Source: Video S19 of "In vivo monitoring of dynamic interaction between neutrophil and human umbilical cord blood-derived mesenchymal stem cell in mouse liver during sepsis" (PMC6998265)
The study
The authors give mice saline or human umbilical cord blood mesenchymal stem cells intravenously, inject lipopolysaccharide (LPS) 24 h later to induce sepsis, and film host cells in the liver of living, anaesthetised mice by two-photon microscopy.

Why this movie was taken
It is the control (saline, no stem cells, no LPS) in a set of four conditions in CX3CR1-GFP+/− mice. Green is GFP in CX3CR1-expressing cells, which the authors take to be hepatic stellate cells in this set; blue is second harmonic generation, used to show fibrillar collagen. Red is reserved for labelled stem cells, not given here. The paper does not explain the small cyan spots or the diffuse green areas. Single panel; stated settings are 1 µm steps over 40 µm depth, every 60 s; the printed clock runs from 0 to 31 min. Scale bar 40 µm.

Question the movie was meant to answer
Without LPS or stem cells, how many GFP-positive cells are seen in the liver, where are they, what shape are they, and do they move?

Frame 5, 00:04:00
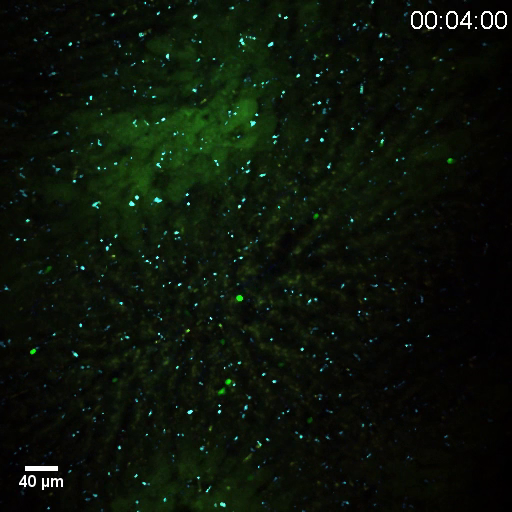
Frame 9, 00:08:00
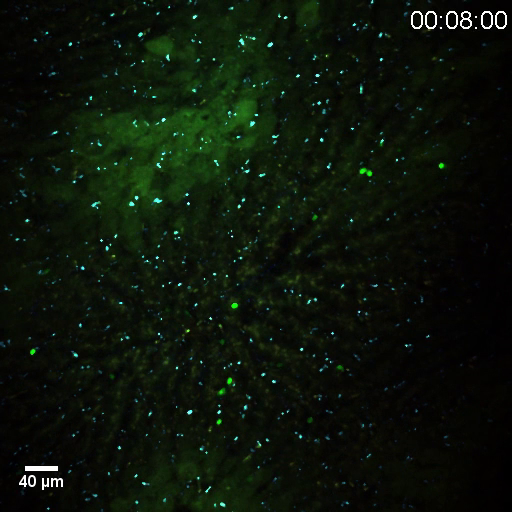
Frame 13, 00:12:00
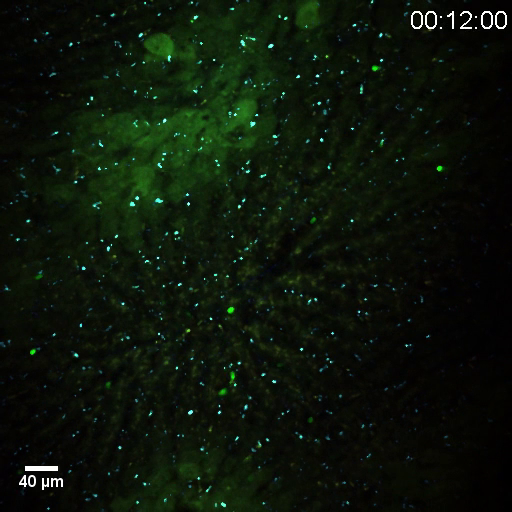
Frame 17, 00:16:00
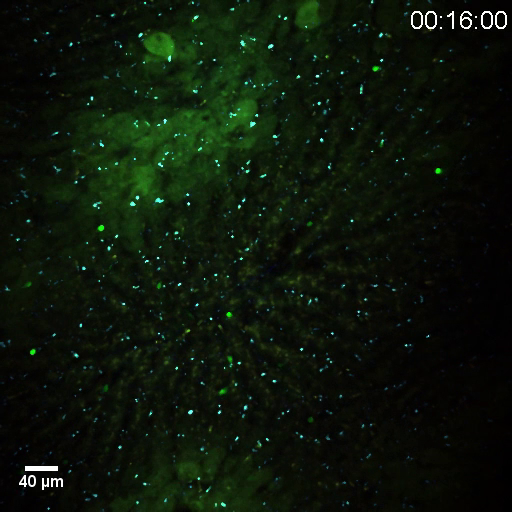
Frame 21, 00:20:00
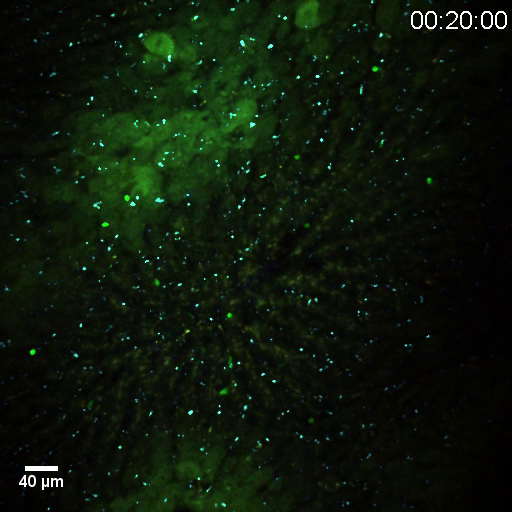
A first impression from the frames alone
Single hepatocyte-sized cells brighten one by one while their neighbours stay dark. Seen: one large cell above the patch is barely visible at first, emerges at about 4-6 min and is a sharp-edged bright body by about 10-12 min. A second, roughly 175 µm away, emerges over a similar period, and fainter ones show to the right after about 22 min. Adjacent tissue changes little and most fixed spots stay in place. Inference: individual hepatocytes may switch metabolic or redox state (flavin autofluorescence rises on oxidation), suffer light stress, or take up a fluorescent substance. A smooth depth shift should brighten neighbours too, although a cell protruding into the top of the imaged stack could mimic this. A cell-by-cell response in a saline control matters because it could be read as a GFP change in the treated conditions.

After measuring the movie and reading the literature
Large liver cells light up one by one
In two of six movies of mouse liver, including this untreated control, single large cells that look like hepatocytes turned green one after another, mostly without moving into view; the cause was not tested, but stress from the exposed preparation or the laser is the likeliest.

The raw stacks, a viability dye, a spectrum and a GFP-negative mouse are all missing, so the cause of this event is untested. What can be settled is whether it is there.

It is. In this control movie both named cells brighten: cell 1 from 34 to about 110 grey levels, levelling near 17 minutes; cell 2 from 21 to 112, still rising at the end, while dark tissue stays at 3-5. Neighbours are not quiet throughout, as the first reader thought: the patch doubles, another grows at the bottom edge, and many cell-sized bodies rise at scattered times.

The obvious rival is a cell drifting up into the imaged slab. Some drift exists. Cell 1 nearly doubles its outline between frames 8 and 12 as the image shifts, spots are lost over time and rather more in bright areas, and the spots left in the brightest areas are dimmer. Cell 2 argues the other way: outline, position and dim nucleus-like centre hold while its gain grows more than ten-fold. Across the field, brightening does not track loss of the spot pattern.

The event repeats in one of five other movies. In the capsule view S17, six of nine traced bodies stay flat and then rise at least two-fold, at different minutes. The clearest goes from 39 to 243 in six frames within a steady outline. Its collagen surroundings correlate 0.95 with the start at onset and later 0.85, a field-wide change that partly reverses while the cell stays bright. Neighbouring meshes remain dark. Four other measured S17 outlines grow by the last frame, so a steady outline is shown for one of five. S20, S21, S22 and S1 show essentially no such area.

The rest is inference. Size and shape suit hepatocytes under the capsule. The excitation, 880-900 nm, suits flavin, and rising endogenous fluorescence sparing the nucleus is a described marker of photodamage, seen also in liver sections. Single hepatocytes can lose mitochondrial polarisation all-or-none after ethanol. I favour local stress of the exposed liver at about 60%. Dye-like uptake through failing membranes and harmless redox switching remain open, and colour does not decide, because my GFP comparison failed.

The paper does not mention it; its control panel shows the patch and arrows only small GFP cells. Practical message: diffuse green in at least these two movies changes with time and should not be counted as stable GFP signal. It is probably a new case of a known kind, of moderate interest.

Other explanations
1. Cells moving into the imaged depth. For: S19 tissue moves (top-region blue correlation with f1 falls to about 0.5); cell 1 outline grows; 4 of 5 measured S17 areas grow by f13, partly by merging with neighbours or as the field shifts. Against: cell 2 outline and void hold; tile-wise brightening is unrelated to loss of the cyan pattern (Spearman 0.02, p 0.72); collagen 0.94-0.97 when the first S17 cells rise. About 15% as main cause in S19, under 10% in S17.
2. Benign redox switching. For: asynchronous; hepatocytes can depolarise all-or-none in vivo. Against: clustered in patches, little reversal, 2 of 6 movies. About 12%.
3. Uptake of a fluorescent substance through leaky membranes. For: one-by-one onset and plateau. Against: no green dye described. Not excluded by the red signal. About 12%.
4. CX3CR1-GFP switched on in hepatocytes. Against: minutes are too short and hepatocytes are not known to use this promoter (established knowledge); the colour test was not made. Under 3%.
5. Gain or display change. Against: local rise with a nearly stable field median. Under 2%.

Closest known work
Nearest: PMC4208781 (opened): rising endogenous two-photon fluorescence marks photodamage in brain in vivo, cultured cells and cryosections including liver; nucleus spared. Same: in-place rise during repeated scanning. Differs: picosecond label-free imaging of a scanned box; liver only as rehydrated cryosections. Left as new: single large liver cells rising at separate times in a living mouse, cause unproven.
PMC3950152 (opened): single hepatocytes depolarise all-or-none in living mice after ethanol; saline-treated cells stay polarised. Differs: ethanol, dyes, hours.
PMC8353720 (opened): normal hepatocytes differ in NAD(P)H and FAD; passages read give no switching over minutes.
PMC10252319 (opened): damaged hepatocytes in slices first gain, then lose NAD(P)H fluorescence, over hours.
PMC6960139 (opened): liver autofluorescence patches in fatty liver; no time-lapse of switching in the passages read.
PMC10939229 (opened): photodamage-monitored imaging; led to PMC4208781.

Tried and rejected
Depth drift tested by spot survival, tile correlation, outline and collagen stability: not enough alone, but it contributes to cell 1 and cannot be ruled out for every body. Fixed outline held in only 1 of 2 S19 cells and 1 of 5 S17 cells. Spot survival was lower in bright areas (0.70-0.71 versus 0.85), perhaps from raised background; it counts weakly against me. The GFP-cell control was misplaced on background (about 19) and discarded, so an earlier claim that the colour excludes pure GFP is withdrawn. My first version also gave the S17 collagen correlation at onset as 0.99; the correct values are 0.97 (f5) and 0.95 (f6). Macrophage fading in S17 was not measured. The literature searches were mostly off-topic.

